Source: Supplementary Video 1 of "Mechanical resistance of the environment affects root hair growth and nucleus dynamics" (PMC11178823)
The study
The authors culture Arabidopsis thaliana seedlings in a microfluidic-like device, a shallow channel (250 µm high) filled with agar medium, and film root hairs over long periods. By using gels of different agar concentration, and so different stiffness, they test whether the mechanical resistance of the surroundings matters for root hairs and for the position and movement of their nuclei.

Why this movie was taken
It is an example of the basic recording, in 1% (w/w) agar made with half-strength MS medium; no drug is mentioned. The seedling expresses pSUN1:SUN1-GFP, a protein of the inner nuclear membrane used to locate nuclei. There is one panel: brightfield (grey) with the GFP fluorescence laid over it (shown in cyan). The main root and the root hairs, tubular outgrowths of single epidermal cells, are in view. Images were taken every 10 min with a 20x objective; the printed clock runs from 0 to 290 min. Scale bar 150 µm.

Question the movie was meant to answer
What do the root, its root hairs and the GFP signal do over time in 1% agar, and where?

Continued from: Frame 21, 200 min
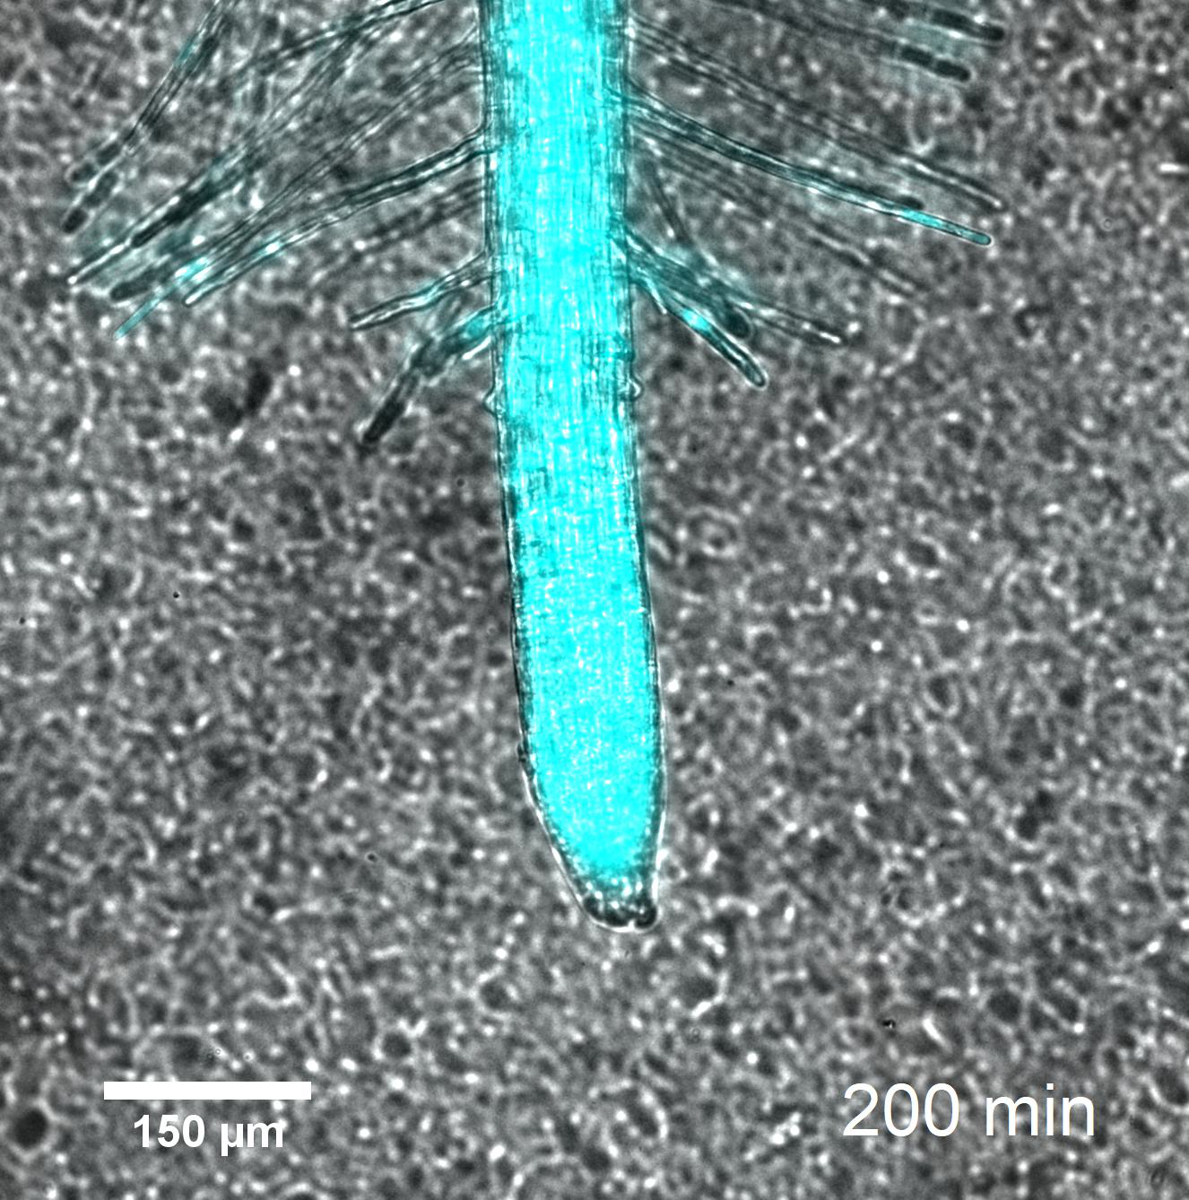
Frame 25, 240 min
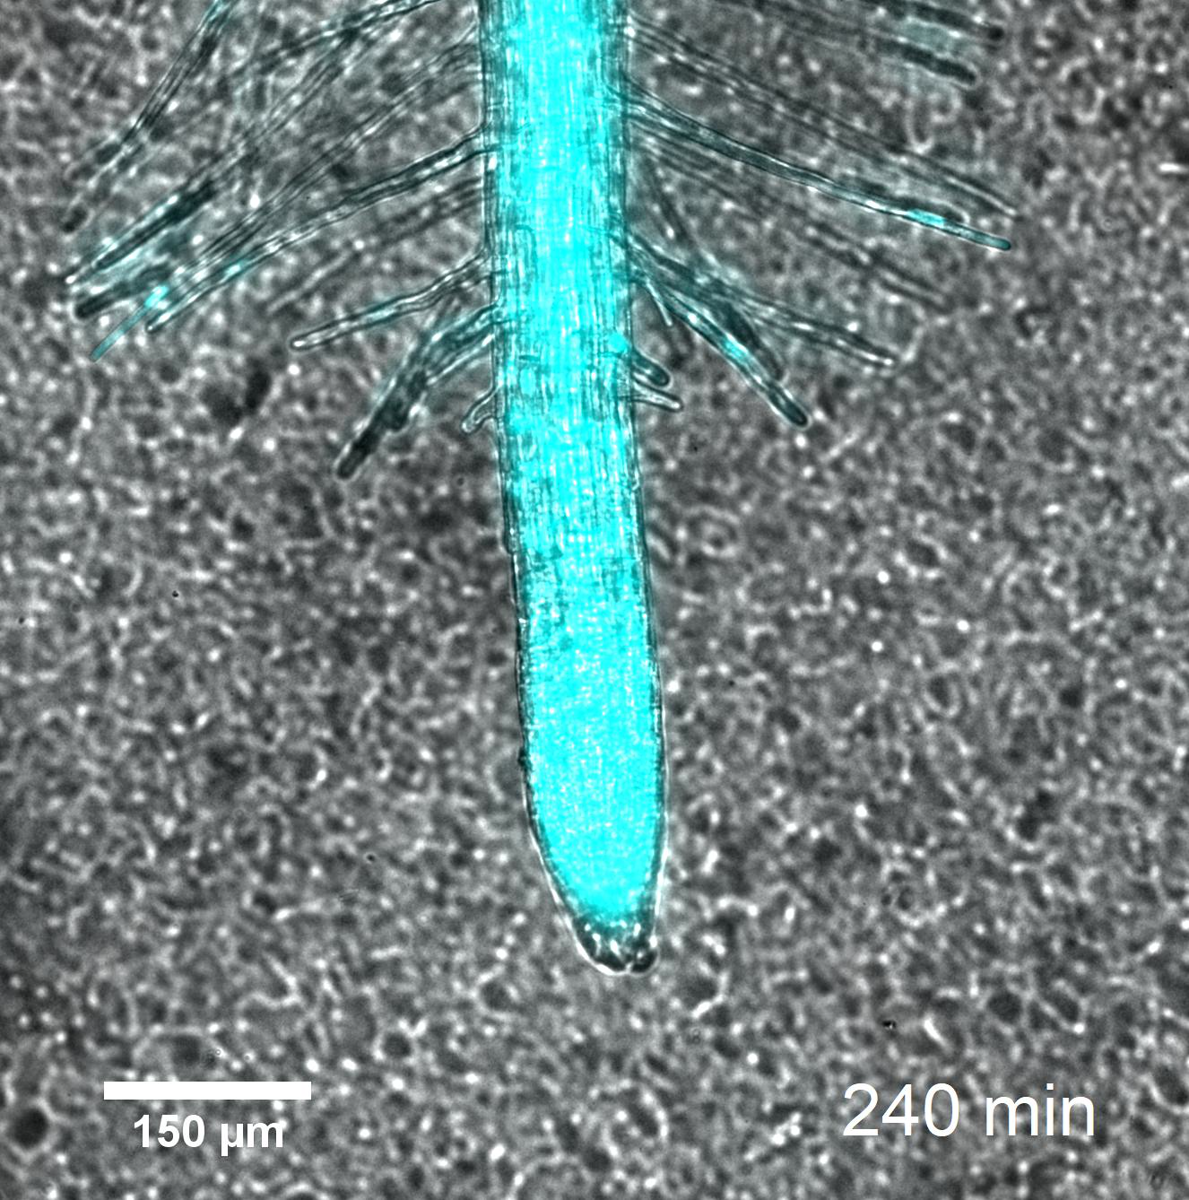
The newest hair cells have moved from bulging to tip growth: both bulges are now tubes of about 30–38 µm. Just behind the right one, a second hair appears beyond the flank at about 210 min and reaches a similar length, with a SUN1-GFP patch near its base that may be its nucleus. As it lies slightly farther from the tip, initiation is not strictly tipward; neighbouring files may differ in timing, or the hair began out of view.

Nuclear movement differs between hairs. In the bright older hair, the SUN1-GFP spot has almost stopped while the apex adds about 15 µm, so the gap widens slightly to about 60 µm; this alone cannot distinguish a pause from an end to transport. In a long left-flank hair that is also slowing, the spot keeps moving and the gap narrows from about 70 to 60 µm. The spot in the old left-flank bundle travels another 40 µm or so back toward the base. In a younger right-flank hair, growing about 40 µm, the SUN1-GFP patch still moves outward, roughly 75 µm behind the apex.

The root tip advances about 32 µm. Behind about 260 µm from it, SUN1-GFP in the root body has become patchy, perhaps as elongating cells space their nuclei apart.

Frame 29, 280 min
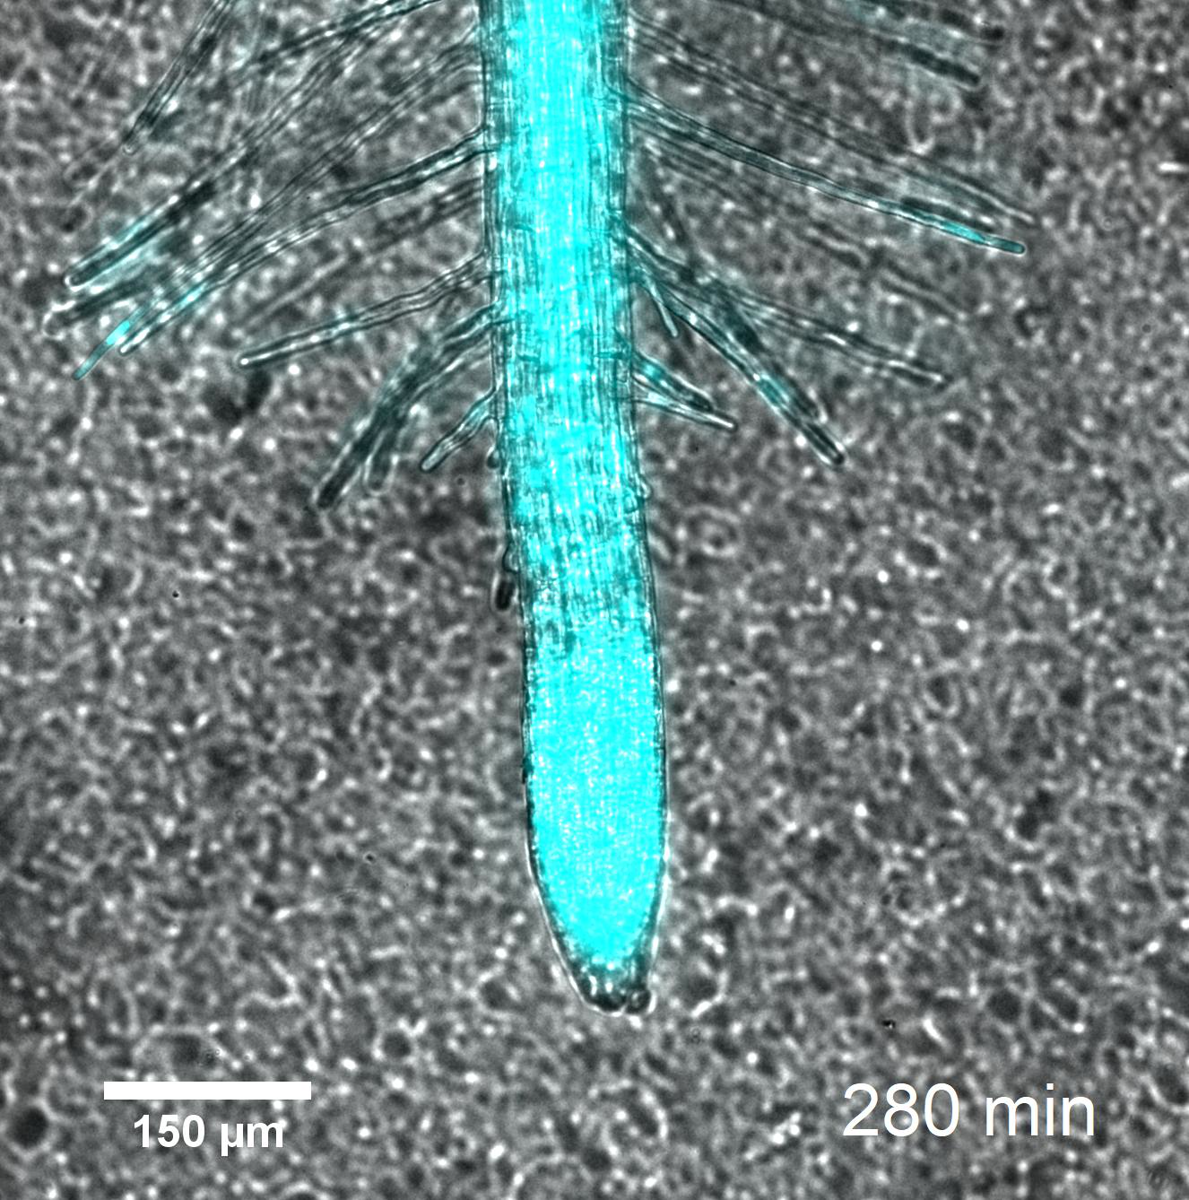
Hair initiation has come closer to the root tip: on the left flank a swelling, first visible at about 240 min and only some 310 µm behind the tip, is followed by a short tube growing at roughly 1 µm/min. The tube lies close along the root and points tipward, out of focus. By 280 min a rounded bulge is distinct beside its rear end; it may be the tube's base or a neighbouring cell initiating. Bulges also swell about 390 µm back on both flanks. Initiation position therefore varies between cells, perhaps because their files mature at different times. The root tip adds about 30 µm.

The two youngest established hairs each extend about 40 µm. In the second young right-flank hair, the basal SUN1-GFP patch moves some 25 µm into the shaft, supporting nuclear entry. In the longer hair behind it, the patch still trails the apex by about 70 µm.

The SUN1-GFP spot in the bright older hair resumes its advance, moving about 30 µm, mostly between 240 and 270 min, while the apex gains about 10 µm, so the gap narrows to about 45 µm. The slowing left-flank hair reaches a similar gap. In both, nuclear transport, probably actin-based, outlasts fast tip growth.

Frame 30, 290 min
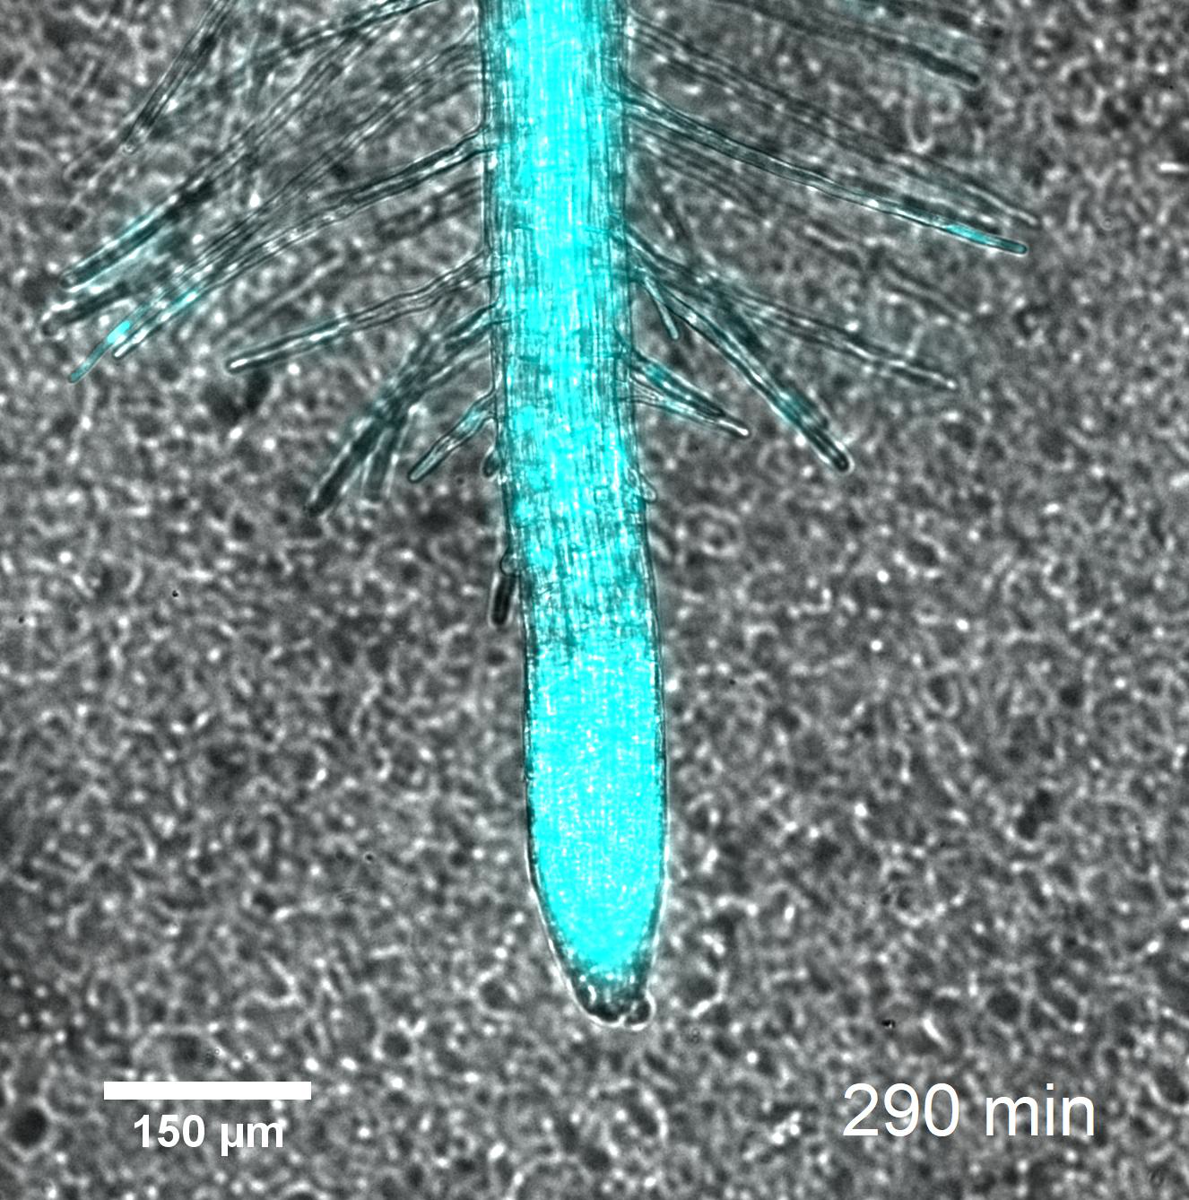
Growth is continuing rather than ending: the root tip advances roughly 9 µm in these 10 min, close to its earlier rate, while the hair bases behind it stay anchored. The new length is therefore still made ahead of the hair zone, over so short a time mainly by cell elongation. The dense SUN1-GFP domain keeps its place behind the cap, as expected if small, closely packed meristem cells move forward with the tip and their descendants elongate behind, spacing their nuclei apart.

Hair growth still depends on age. The youngest left-flank tube gains about 9–10 µm, still angled toward the root tip, and other young hairs add about 8–11 µm. The older bright hair adds only 2–3 µm, and its SUN1-GFP spot barely moves, too little to separate renewed pausing from measurement error.

The right-flank bulge enlarges slightly, and another bulge beside a short left-flank hair is clearer. Both are probably hairs initiating, though neither contains a resolvable nucleus.

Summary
An Arabidopsis root advances by making and elongating cells behind its cap, while older epidermal cells anchor in place and send out hairs by tip growth. From 0 to 290 min the tip moved about 240 µm through the gel (0.8–0.9 µm/min), curving slightly up to about 160 min. Hair bases stayed fixed, so the added length came from cells ahead of them. New hairs began in clusters, at about 20–60, 70–110, 180–210 and 240–280 min, usually 350–400 µm behind the tip but once at about 310 µm, then extended at roughly 1 µm/min. Older hairs slowed. One bright right-flank hair gained about 95 µm in the first 80 min but only 12 µm in the last 50. Its SUN1-GFP spot, probably the nucleus, trailed the apex by about 70 µm until 160 min, then closed to about 45 µm as growth faded. In an old left-flank bundle a spot moved outward until about 100 min, then reversed and travelled back toward the hair base. Transport is probably actin-based, although actin was not labelled.

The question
The movie answers the question partly. It clearly shows steady root advance through 1% agar, hairs starting in successively younger cells and growing outward from stationary bases, and strong SUN1-GFP in the root body with weaker signal in hairs (compare 0, 80, 160, 240 and 290 min). In the bright right-flank hair, 80 and 160 min show the SUN1-GFP spot moving behind the growing apex, and 240 and 290 min show it nearing a slowing apex. In the old left-flank bundle, 100, 160 and 240 min show a spot retreating. Nuclear entry is suggested in a few younger hairs, but most nuclei are unresolved. With one gel and one root, the movie cannot show whether stiffness matters.

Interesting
Nuclear position appears to go through stages. SUN1-GFP spots follow growing apices at about 70 µm, close up as growth slows (to about 45 µm in two hairs), and in one old hair move back by 80 µm or more after about 110 min. Other work reports a 77 ± 15 µm gap during Arabidopsis hair growth, and nuclei leaving the tip when growth ends (PMC3982112). I am fairly sure of the movements, less sure which overlapping hair holds the retreating spot. Confocal tracking of many nuclei with labelled actin, and stopping growth with drugs, would test whether growth arrest releases the nucleus.

SUN1-GFP brightens near the root tip up to about 160 min. From about 180 min it becomes patchy farther back, with a sharp border about 280 µm behind the tip at 290 min. Rapid elongation may space nuclei apart, or expression may fall. I am fairly sure of the pattern but not the cause, since focus or bleaching could contribute. Confocal counts of nuclear spacing and per-nucleus intensity would test this.

The left-flank tube that appears after about 240 min runs tipward along the root. It may follow weaker gel or a gap at the root surface, or simply lie in another plane beside a second bulge, so whether one hair bends is a guess. Three-dimensional imaging in gels of different stiffness would separate these.

